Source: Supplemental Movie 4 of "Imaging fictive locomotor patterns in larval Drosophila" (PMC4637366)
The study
The authors dissect out the central nervous system of third-instar Drosophila larvae, so that it receives no sensory feedback, and image the motor activity it produces on its own with a genetically encoded calcium sensor. They compare this with the movements of intact larvae.

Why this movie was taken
It looks at two motor neuron types at once. GCaMP3 (brighter when calcium rises) is driven by RRAF-GAL4 in aCC, which innervates a dorsal longitudinal muscle, and by BAR-GAL4 in the LT motor neurons, which innervate lateral transverse muscles. No stimulus or drug is described. Widefield epifluorescence of the nerve cord; left panel "Raw" fluorescence, right panel "DF", presumably change in fluorescence, both in false colour (bar at top right, brighter colours are higher). The outlines "a" and "L" are presumably the aCC and LT neurite regions measured. The printed clock runs from 0 to 88 s, about 0.2 s between distinct frames; many frames are repeats. The length of the white scale bar and the orientation are not stated.

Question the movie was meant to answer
When does calcium change in the aCC and LT regions relative to each other, and how is activity distributed across the nerve cord over time?

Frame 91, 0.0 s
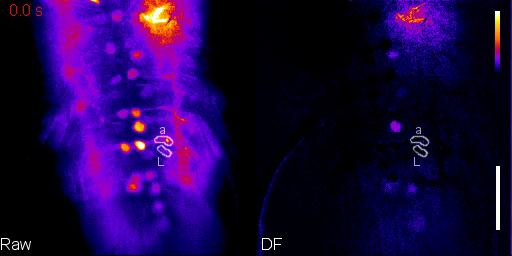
The larval nerve cord contains repeated segmental motor circuits, and here it has been cut off from muscles and sense organs, so any rhythm must come from its own central networks. GCaMP3 reports calcium in aCC, which drives a dorsal longitudinal muscle, and in the LT motor neurons, which drive transverse muscles. The paired somata near the midline are probably mostly aCC, with neurites running out to the lateral neuropil and nerve roots. In crawling larvae, contraction travels from segment to segment, and within a segment longitudinal muscles shorten before transverse ones. The recording asks whether the isolated cord keeps that order between the neighbouring aCC and LT neurites of one hemisegment.

At the start, the measured hemisegment is quiet: both outlines are nearly dark in DF. Activity is instead strong in neurites on one side near one end of the cord, without a matching signal across the midline, so drive there is currently lopsided. A few somata at the opposite end, toward which the nerves trail and which is therefore probably posterior, are also faintly active. A midline soma near the outlines is moderately elevated, though whether it is rising or decaying cannot be told from one frame. Its bright neighbours in Raw are dark in DF, so their brightness probably reflects sensor expression or resting calcium. No wave direction can be read yet.

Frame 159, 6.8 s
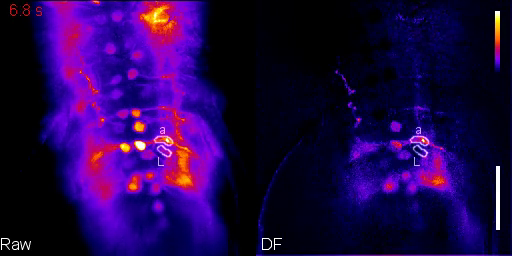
A wave of motor activity is climbing the cord and has just recruited the measured hemisegment's aCC. The burst at the far end dies away over about three seconds. Meanwhile, somata toward the opposite end gain calcium, the brightest peaking around 5 s. The "a" neurite starts to rise near 4.6 s, and by 6.8 s it is bright along with its lateral process. Neurites across the midline join in, more weakly, and the next segment's are just starting. This order suggests travel toward the initially active end, which would be forward if that end is anterior.

The "L" region remains dark, so aCC leads LT here. With sensory feedback removed, that delay must arise centrally, probably from premotor interneurons that excite aCC early or hold LT back. The neighbouring aCC soma brightens after its neurite, fitting calcium entry near synaptic inputs and slower filling of the cell body.

The midline soma left uncertain earlier was decaying; it is now rising again. A beaded neurite several segments ahead on the other side also lights up; its identity is unclear.

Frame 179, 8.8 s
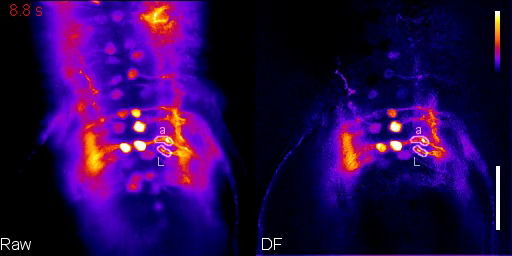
The LT motor neurons have now joined aCC: the "L" neurite begins to rise near 6.8 s, reaches half its peak by about 7.4 s and is clearly active by 7.8 s, 2–3 s after aCC's first rise. The rise follows a distinct neurite that was still dark when "a" was already bright, so it is unlikely to be only blur from aCC. aCC keeps climbing as LT joins, and the two peak almost together near 8.6–8.8 s, so they overlap rather than alternate. Delayed LT excitation or release from inhibition could explain this; in other work a GABAergic interneuron specifically delays the LT motor neurons (PMC4980426). GCaMP3's slow decay may exaggerate the overlap.

The wave also moves on. Neuropil and somata in the segment behind have lost more than half of their signal by 8.8 s, while neurites in the segments ahead strengthen and a neighbouring midline soma becomes very bright. LT thus switches on roughly as drive strengthens in the next segment, suggesting that the two steps are coordinated centrally.

Across the midline, lateral neuropil rises sharply from 7.4 to 8.2 s, making the wave more bilateral, though the sides are not perfectly synchronous. The unidentified beaded neurite persists without clearly joining this advance.

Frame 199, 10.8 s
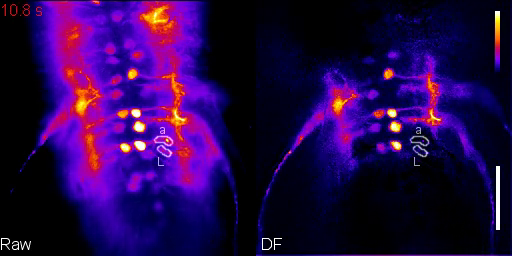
The wave has left the measured hemisegment, and its aCC and LT neurites switch off almost together. LT fades strongly by 9.8 s, a bright spot in "a" lingers slightly longer, and both are nearly dark by 10.6 s. LT's calcium signal is therefore shorter and nested within aCC's: late to start, but not late to stop. Loss of excitation or arriving inhibition could end both. Such fast decay makes it less likely that slow GCaMP3 kinetics alone explain their overlap, while the neighbouring soma stays bright, as expected if calcium clears more slowly there.

Drive moves onward: neurites in the next segment peak, then those ahead strengthen as their midline soma brightens from about 9.4 s. Across the midline, the old active neuropil fades while a patch farther along appears around 10.2 s, at the base of the fading beaded neurite. Axons in that side's nerve also brighten, suggesting motor spikes are leaving the cord despite having no muscle to move.

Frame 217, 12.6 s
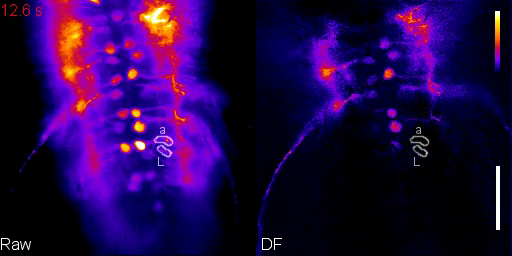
The wave is now reaching the end of the cord that was active at the start, while the segments behind it fall silent. On the measured side, neurites just ahead of "a" and "L" fade first, then those in the next segment. Across the midline, one neuropil patch declines after about 11.4 s as the next strengthens. Recruitment ahead remains stepwise: the band of lateral neuropil activity advances at about 1.2 s per segment on both sides and reaches the far end only at about 12.4 s. Each segment stays active for 2–3 s, so several are bright at once, but their onsets are ordered. Drive therefore still seems to be passed along the cord rather than delivered jointly to its far end.

The midline somata dim in the same order as their neurites, but later. The one beside the outlines nears baseline about 2 s after "a" went dark, supporting slower calcium clearance in cell bodies. It remains bright in Raw, so much of that brightness is resting signal.

The measured side's most visible nerve dims by about 12 s and the opposite one about a second later. The opposite nerve leaves one segment farther along, and its partner on the measured side dims at the same time (half-fall 12.6–12.8 s), so this difference reflects the wave's progress, not unequal output on the two sides.

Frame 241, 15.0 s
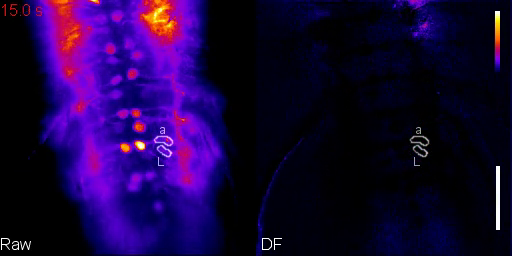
The wave has run its course, and the cord falls nearly silent between bouts. Shutdown keeps the wave's order: across the midline, the neuropil patch nearest the outlines fades by about 13.8 s and the next one ahead by 14.6 s. On the measured side, far-end neuropil stays strong until 13.8 s, then collapses to a faint remnant. Motor neurons there are the last to lose drive, perhaps because the wave ends there, although activity could continue beyond the field. The midline somata follow in similar sequence, all near baseline by 14.6 s.

The burst at this end at 0 s may therefore have been the tail of an earlier wave. "a" and "L" stay dark, and no new wave has clearly started.

The opposite nerve still glows faintly for up to a second after its own segment's neuropil is dark, which slow calcium clearance in axons could explain.

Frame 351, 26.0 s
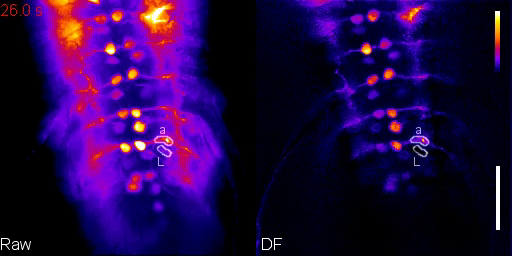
A second bout starts at the same end as the first wave, but aCC then becomes active almost synchronously along the cord. After silence at 16.8 s, apart from a diffuse glow there, somata at that end gain calcium by 18.6 s. "a" begins near 19 s, about 15 s after its previous rise, and by 20.6 s it, its lateral process and the opposite neuropil are active. aCC neurites in the segments ahead show only faint signal, in forward order, over about 21–23 s; by 24.2 s neurites and somata in all visible segments ahead, including the far end, are rising together while the starting somata decline. The bright lateral band that moved along the cord in the first wave is missing, so broad drive to aCC, or a fast spread restricted to it, is likelier than the same stepwise relay.

"L" stays dark while "a" remains bright for over 5 s, and lateral neuropil stays nearly dark in the segments just ahead too, so LT seems to be missing from several segments, not just one. "a" also reaches only about 60% of its first-wave peak. LT motor neurons thus need more than this level of aCC activity, perhaps additional excitation or release from inhibition. The next segment's activation also fails to bring in LT, weakening the link I proposed earlier. The neighbouring aCC soma again lags its neurite.

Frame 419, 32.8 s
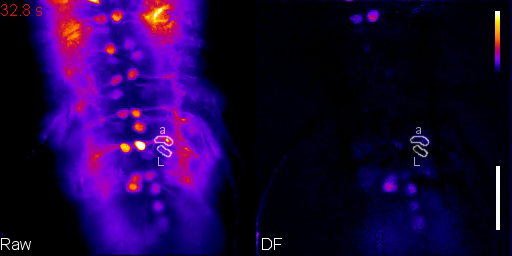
The near-synchronous bout ends much as it spread, with most segments losing drive together. Calcium holds through 27.0 s, weakens by 28.2 s, and by 29.4 s most neurites along the cord, including "a", have nearly gone dark. The first wave instead shut down segment by segment, so this favours a shared drive that was withdrawn broadly. The far end is an exception: its neuropil lingers past 30.6 s, with a diffuse glow across the midline, so activity may have continued beyond the field. Midline somata again outlast their neurites by a few seconds.

"L" never rises, although aCC was active for roughly 8–9 s, longer than in the first wave but more weakly. Sustained, moderate aCC activity therefore does not bring in LT, which probably needs either stronger shared drive or an input specific to the travelling wave.

A third bout now seems to be starting at the usual end: a diffuse glow at 30.6 s precedes rising somata there by 31.8 s, about 13 s after the previous start. At 32.8 s "a" shows only a faint hint of signal.

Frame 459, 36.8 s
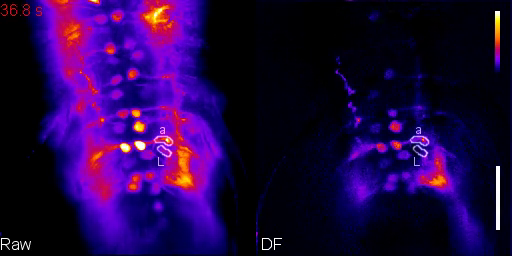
The third bout is developing as a travelling wave again. The measured segment's aCC begins to rise by 33.4 s and is clear at 34.2 s, with its opposite neuropil following. By 36.2 s midline somata in the next segment ahead are brightening while those at the starting end dim.

In the segment behind, lateral neuropil stays almost quiet until 35.4 s, then climbs steeply to 36.8 s, more strongly on the measured side, where axons in the nerve also brighten. These are probably late-recruited motor neurites, perhaps LT, since that segment's somata rose well before and are already declining. If so, a segment's LT output comes as aCC fires one segment ahead, reviving the link I had weakened. "L" itself is still dark, about 3 s after aCC's onset.

The beaded neurite lights up again from about 34.8 s, a second or two after aCC, as in the first wave, so it may be wave-related after all. The aCC soma shows little lag behind "a" this time.

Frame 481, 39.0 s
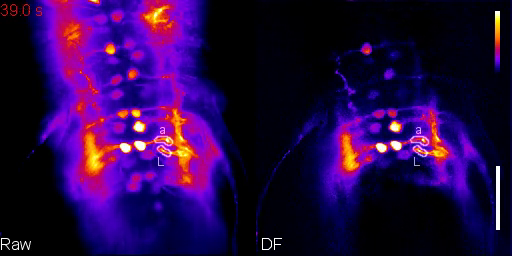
The travelling wave now recruits LT in the measured segment, the step missing from the synchronous bout. "L" starts to rise near 37.0 s, reaches half its peak by 37.6 s and is strong by 38.2 s, 3–4 s after aCC's onset. aCC steps up at the same moment: after a plateau at roughly the synchronous bout's level, the "a" signal nearly doubles, and its distant soma steps up too, so this is not just blur from the LT neurite. Both cell types peak near 38.8 s. The arriving wave front thus seems to bring a second, stronger drive shared by aCC and LT, added to an earlier drive that reached aCC alone.

Neuropil in the segment behind, which climbed about 2 s earlier, fades to a remnant by 39.0 s. This supports LT output there too, passed forward one segment. Across the midline, lateral neuropil rises steeply over the same second, making this step more bilateral than the last. Nerve axons brighten on both sides, and neurites in the next segment strengthen.

A soma several segments ahead brightens from about 37.2 s and sends a thin process toward the beaded neurite. They may be one neuron, but in the first wave the beads lit for several seconds without this soma, so the link is uncertain. Its place in the repeated midline pairs suggests an aCC.

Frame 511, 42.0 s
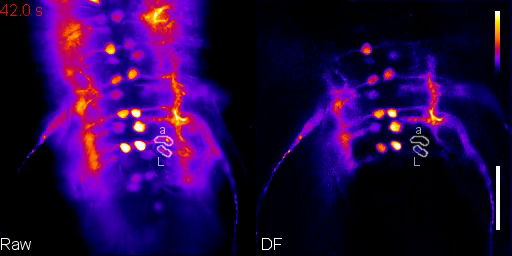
The travelling wave now leaves the measured segment, and once again aCC and LT shut off nearly together. The lateral neuropil joined to "L" declines first, from 39.4 s, then "L" and the last bright spot in "a" fade through 41.0 s, with both almost dark by 41.4 s. LT was therefore active for the last half of an aCC burst lasting about 8 s. The synchronous bout's aCC burst was about as long yet lacked LT, so aCC duration does not set LT recruitment; a shared loss of drive could end both.

As "L" fades, a short medial neurite in the next segment strengthens, peaking with its lateral neuropil around 41 s. It lies where an LT neurite would, so it is probably LT. Somata another segment ahead rise clearly by 42.0 s, again fitting LT output alongside aCC one segment ahead.

Across the midline, the old neuropil fades while a patch ahead appears from 41.4 s, as the beaded neurite dims, repeating the first wave. That side's nerve axons brighten. The measured segment's somata dim last.

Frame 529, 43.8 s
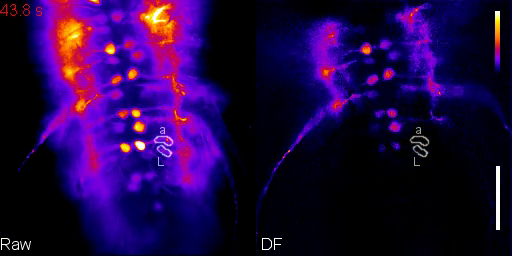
The travelling wave is now reaching the far end while motor drive drains from the segments behind it. On the measured side, neurites just ahead of "a" and "L" dim from 42.6 s and the next segment's follow by 43.8 s. Across the midline, the patch nearest the outlines is almost gone by 43.0 s; the next peaks around 42.6–43.0 s with a short medial process, probably motor dendrites and perhaps LT, and then fades as neuropil ahead strengthens.

Far-end neuropil starts to rise on both sides from about 43 s, before the segments behind are silent, but the order of onsets stays stepwise all the way along, as in the first wave. The front takes about 1.6 s per segment, against about 1.2 s before. Far-end activity began about 10 s after aCC's onset, against 7–8 s in the first wave. LT onset was also later (3–4 s versus 2–3) and aCC's burst longer (8 s versus 6). LT timing may therefore scale with wave speed; other work describes a constant phase between longitudinal and transverse motor output across wave speeds (PMC6572865). That suggests one shared central timing process rather than a fixed delay, though two waves cannot establish this.

Somata beside the outlines are nearly at baseline about 2 s after "a", as before.

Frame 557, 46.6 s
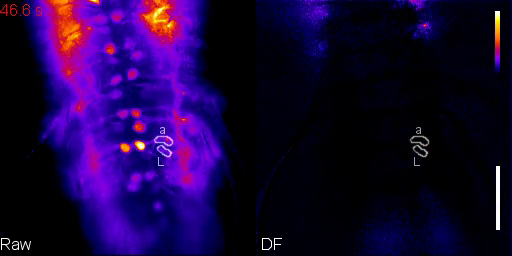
The third wave ends at the far end, and the cord prepares for another bout. Shutdown keeps its order: across the midline, the patch at the nerve root collapses by 44.6 s and the next by about 45.2 s. Far-end neuropil is still strong then, having brightened on the measured side around 44.6 s, before both sides decline to remnants by 46.6 s. Midline somata follow in sequence, the farthest disappearing last, by 46.2 s. The opposite nerve dims within about half a second of its neuropil, so axonal calcium clears fairly quickly here.

"a" and "L" stay dark, but a diffuse glow returns at the starting end from about 45.2 s and grows. It is probably out-of-focus neurons there. Such a glow preceded the last two bouts, and this one appears about 15 s after the previous one. Each start has come as far-end activity waned or shortly after, suggesting that finishing one bout permits the next, perhaps by lifting inhibition, although an independent pacemaker could give similar timing.

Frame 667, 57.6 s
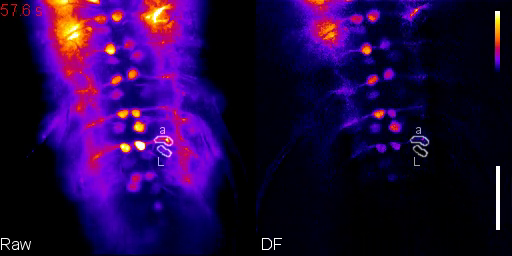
The fourth bout again begins at the usual end and gives way to nearly synchronous aCC drive, so wave and synchronous bouts have alternated so far. The starting-end glow resolves into active somata by 50.2 s, when "a" and its opposite neuropil faintly appear, about 17 s after aCC's last onset. The front then barely advances until about 52.2 s. Over the next 1.5 s aCC neurites in all visible segments ahead come on, the nearest marginally first, and they strengthen together while the starting somata fade. As before, broad drive, or a very fast spread through aCC, is likelier than the slow relay of the waves.

"L" stays dark although aCC is active for about 7 s, and lateral neuropil in the segments ahead stays nearly dark as well. "a" reaches only about half of its level in the travelling waves, so weak drive, rather than the absence of a special wave input, could also explain the missing LT.

From 55.8 to 57.6 s "a" dims, but its somata persist and far-end neuropil intensifies, far more strongly across the midline. Other work on isolated larval cords describes bilaterally asymmetric anterior activity, interpreted as fictive head sweeps (PMC9018013); this may be similar if the far end is anterior.

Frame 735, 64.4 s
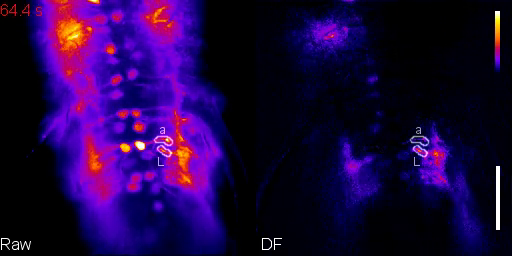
The fourth bout ends as strongly one-sided drive, then the cord switches abruptly to a wave running the other way, away from the far end. From 57.6 to 62.2 s far-end neuropil across the midline stays strong, and that side's midline somata and their neurites remain active for several segments, while most of their measured-side partners and "a" go dark. This asymmetry therefore involves aCC-like neurons along the cord, not only the far end.

From about 62.2 s the far-end calcium falls, and faint neuropil and nerve signals step rearward on both sides: segments ahead light at 62.6–63.2 s, then "a" from 63.2 s, peaking at 63.8 s. "L" follows about 0.6 s behind, strong by 64.4 s, as lateral neuropil here and behind activates, more strongly on the measured side. The starting-end somata never rise first, so this is not a burst from that end. It is probably a backward wave, if the far end is anterior. It is weak at first and strengthens as it moves.

LT thus follows aCC again, without a forward wave. The "a" neurite reaches about the same level as in the synchronous bouts, but only for about a second, too briefly for its soma to brighten much. Neither the strength nor the duration of aCC activity alone therefore explains LT recruitment; travelling drive, in either direction, is the common factor so far.

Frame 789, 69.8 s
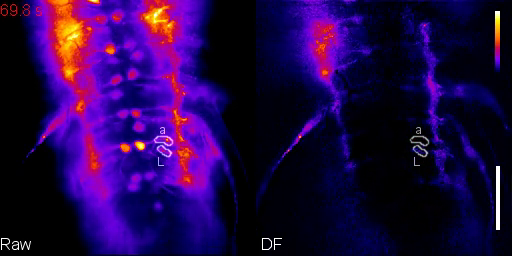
The backward wave completes its course, if the starting end is posterior. After "L" peaks, drive moves to the segment behind by 65.4 s, where neuropil and a short medial neurite, probably LT, flare. It then moves on to the starting end by 66.2–67.0 s, at about 0.7 s per segment and on both sides, roughly twice as fast as the forward waves. "L" falls about 1 s after "a", so here LT is simply shifted later than aCC, whereas in forward waves the two peak and end together. Their order of onset holds in both directions.

A different event follows. From 68.0 s the nerve across the midline brightens with a faint signal in "L". By 69.0 s continuous lateral neuropil lights up along nearly the whole cord and axons brighten in nerves on both sides, all within about half a second, so without the slow stepwise spread of a wave. "a" and the midline somata beside it stay dark, so aCC is largely bypassed. Shared drive probably reaches LT or other labelled neurons; "L" is weak, at about a quarter of its level in waves, which makes their identity uncertain. By 69.8 s the rear fades first while far-end neuropil across the midline persists.

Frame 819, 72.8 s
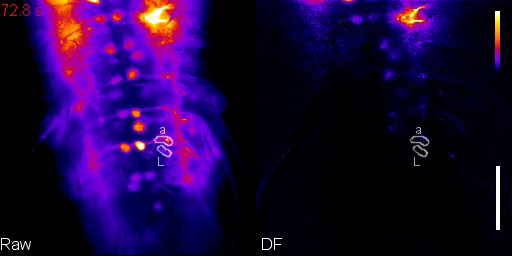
The brief cord-wide burst ends, and drive at the far end shifts from one side to the other. Continuous lateral neuropil and the nerves fade between 70.2 and 71.4 s, and "L" is dark by 70.8 s, so this shared drive lasted only about 2 s. Neuropil across the midline declines more slowly, becoming faint by 72.8 s. As it wanes, measured-side far-end neuropil rises from 70.8 s and is strong by 71.4 s.

The measured side's midline somata follow: those nearest the far end brighten from 70.8 to 71.4 s, while those close to the outlines show only faint signal by 72.8 s. Small neurite spots, including a weak one in "a", suggest that aCC is being gently recruited toward the rear, although a shared input filling somata at different rates is also possible.

This roughly mirrors the asymmetry at the end of the fourth bout, so neither side is fixed as dominant. Crossed inhibition could produce such alternation. It is incomplete, since an opposite soma and neuropil at the field's edge remain active.

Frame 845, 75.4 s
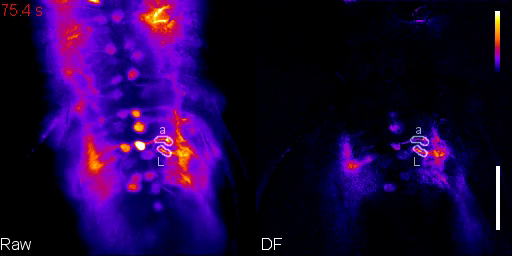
A second backward wave now sweeps from the far end into the measured segment, this time visible from its beginning. As measured-side far-end neuropil fades, midline somata peak and dim in sequence toward the rear. The pair just ahead of the outlines brightens by 73.8 s, then "a", its process and its soma by 74.2–74.6 s. This ordered handover supports the rearward recruitment suggested earlier over shared input filling somata at different rates.

"L" starts to rise near 74.8 s and is strong by 75.4 s, as "a" weakens. LT thus follows aCC by about 1 s, against 2–4 s in forward waves. The aCC-first order holds in both directions, pointing to a segmental premotor delay that shortens in this faster wave. Interneurons that give delayed excitation to LT circuits during either forward or backward waves are known from other work (PMC6572865).

Across the midline, faint neuropil and nerve signals step rearward over 73.2–74.2 s in parallel, and lateral neuropil then rises there with "L", although the aCC somata on that side stay dark. The wave is therefore bilateral, but visible aCC output is mainly on the measured side, suggesting partly separate premotor inputs to aCC and LT-like cells.

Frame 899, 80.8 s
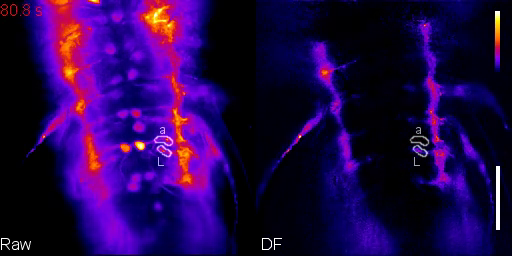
The backward wave runs off the rear of the cord, and a cord-wide burst follows, repeating the earlier sequence. "a" is dark by 76.2 s while "L" stays active, fading only by about 77.2 s. LT therefore outlasts aCC by about 1 s, as in the first backward wave and unlike the forward waves, where the two ended together. Drive passes to the segment behind, where neuropil and a short medial neurite, probably LT, flare around 76–77 s. A soma there across the midline also brightens, so aCC-like activity is not strictly one-sided. By 79.0 s only diffuse terminal activity remains, on both sides.

At 79.8 s the opposite nerve brightens again before strong neuropil signal. By 80.8 s lateral neuropil along both sides and nerves on both sides are active, with weak "L" but dark "a" and midline somata. Two such bursts, about 12 s apart and each just after a backward wave, suggest that the wave's end triggers or permits a shared drive that largely bypasses aCC.

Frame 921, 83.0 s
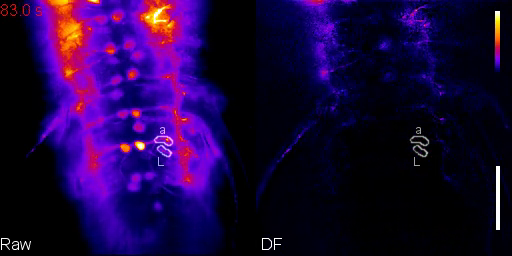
The cord-wide burst peaks and ends, and drive again seems to gather at the far end. Lateral neuropil and nerve axons are strongest near 81.2–81.4 s, then decline along the cord and are nearly dark on the measured side by 82.6 s. Calcium falls first in the rear and last in the far-end neuropil, as in the previous burst, while the opposite nerve lingers faintly.

"L" stays weakly active with the neuropil until about 82.2 s, while "a" never joins. Short medial neurites in other segments, including the one behind, appear and fade with it. Their repeated LT-like position makes simultaneous LT recruitment more plausible, although other labelled neurons may contribute.

By 82.6–83.0 s, neuropil at the opposite far edge brightens, fine far-end neurites on the measured side stay active, and two midline somata there faintly rise. A backward wave followed similar far-end activity after the first burst, so another may be starting, but no rearward spread is visible yet.

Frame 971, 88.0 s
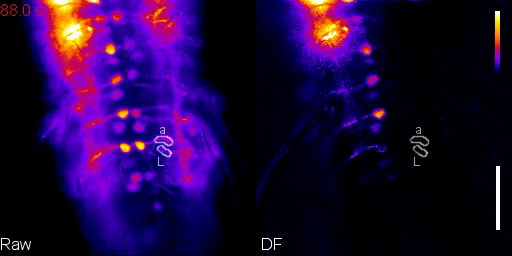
The cord shifts its drive to the side opposite the outlines. Far-end neuropil there intensifies steadily from 83.8 s, while measured-side neuropil fades and "a" and "L" stay dark. The opposite midline somata, probably mostly aCC, brighten toward the rear at roughly one segment per second, from 83.4 s nearest the far end to about 86.6 s beside the outlines.

The neurites make this spread less clearly a wave: those of the two segments just ahead of "a" are already faintly active at 83.8 s, up to 2.5 s before their somata, and the measured segment's follows at 85.4–86.2 s. Slow filling of cell bodies may therefore exaggerate the sequence. On the opposite side, activity is held rather than passed on, whereas the two far-end somata of the measured side, active at first, dim from about 84–86 s. The lopsided drive thus builds up as one side is turned down while the other is sustained. No lateral LT-like burst appears by 88.0 s.

This resembles the end of the fourth bout more than the backward wave I suggested might be starting. Sustained descending drive to one side, perhaps with crossed inhibition, could explain it. In this recording, aCC is thus often active without LT, whereas in travelling waves of either direction LT follows aCC.

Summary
The isolated larval cord generates several motor patterns without sensory feedback, so their timing must arise centrally. GCaMP3 shows motor neuron calcium, from which I infer premotor drive. Two slow forward waves recruited segments one after another from the starting end (probably posterior) to the far end, at about 4–15 s and 31–46 s, taking about 1.2 and 1.6 s per segment. The frame at 42.0 s shows the second after it left the measured segment. Two other bouts (about 18–30 s and 48–63 s) began at the same end, but aCC then became active nearly synchronously along the cord while most lateral neuropil stayed dark; the second ended one-sided. Two faster waves ran backward, at about 62–67 s and 72–79 s and 0.7–0.8 s per segment. Each was followed by a brief cord-wide burst in lateral neuropil and nerves (68–71 s, 80–83 s) that left the measured aCC dark. From about 84 s, drive concentrated on the side opposite the outlines and stayed there until 88 s. Circuits along the cord can therefore be engaged in sequence, together or on one side, probably by switching among shared premotor inputs. The study's recordings of many motor neurons (Supplemental Movies 2 and 3) show comparable forward, backward, synchronous and one-sided episodes.

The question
The movie answers this partly. In all four waves, aCC calcium rose before LT calcium. LT onset followed by about 2–3 s (from 3.8–4.8 to 6.8 s) and 3–4 s (33.0–33.8 to 37.0 s) in the slow waves, yet the two then peaked and ended together. In the fast waves LT followed by about 0.6–1.2 s (63.2 to 63.8 s, 73.6 to 74.8 s) and outlasted aCC by about 1 s both times. LT stayed dark during both synchronous bouts. Across the cord, activity alternated among waves, near silence (15.0 s), cord-wide bursts (69.8 s) and one-sided drive (88.0 s). Only one hemisegment is outlined, widefield blur and GCaMP3 kinetics limit spike timing, and orientation is inferred, though the nerves trailing toward the starting end and the labelled movies of the same study support it.

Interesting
First, aCC was active for about 7–9 s in synchronous bouts without LT, at roughly half its forward-wave level; in backward waves, a similar level of aCC calcium for a second or two came with strong LT activity. In the second forward wave aCC stepped up just as LT came on. LT probably needs a separate, wave-linked input. The dissociation is fairly secure here, its cause is not. In other work a GABAergic interneuron delays LT (PMC4980426) and intersegmental feedback neurons give its circuits delayed excitation (PMC6572865). Imaging or silencing these cells during synchronous bouts could separate inhibition from missing excitation.

Second, both fast waves were followed by lateral bursts with "a" dark and "L" weak. Wave completion may release drive to LT or other labelled neurons. Confidence is low to moderate, from two events. Separate GAL4 lines would identify the cells, and interrupting waves optogenetically would test the link.

Third, far-end activity became one-sided and switched sides, with aCC-like somata following along the cord (57–63 s, 71–75 s, 84–88 s). It may be turning-like: one-sided anterior activity in isolated cords has been read as fictive head sweeps (PMC9018013). The asymmetry is clear, but its function is speculative. Removing the brain or silencing commissural inhibitory neurons would test this.

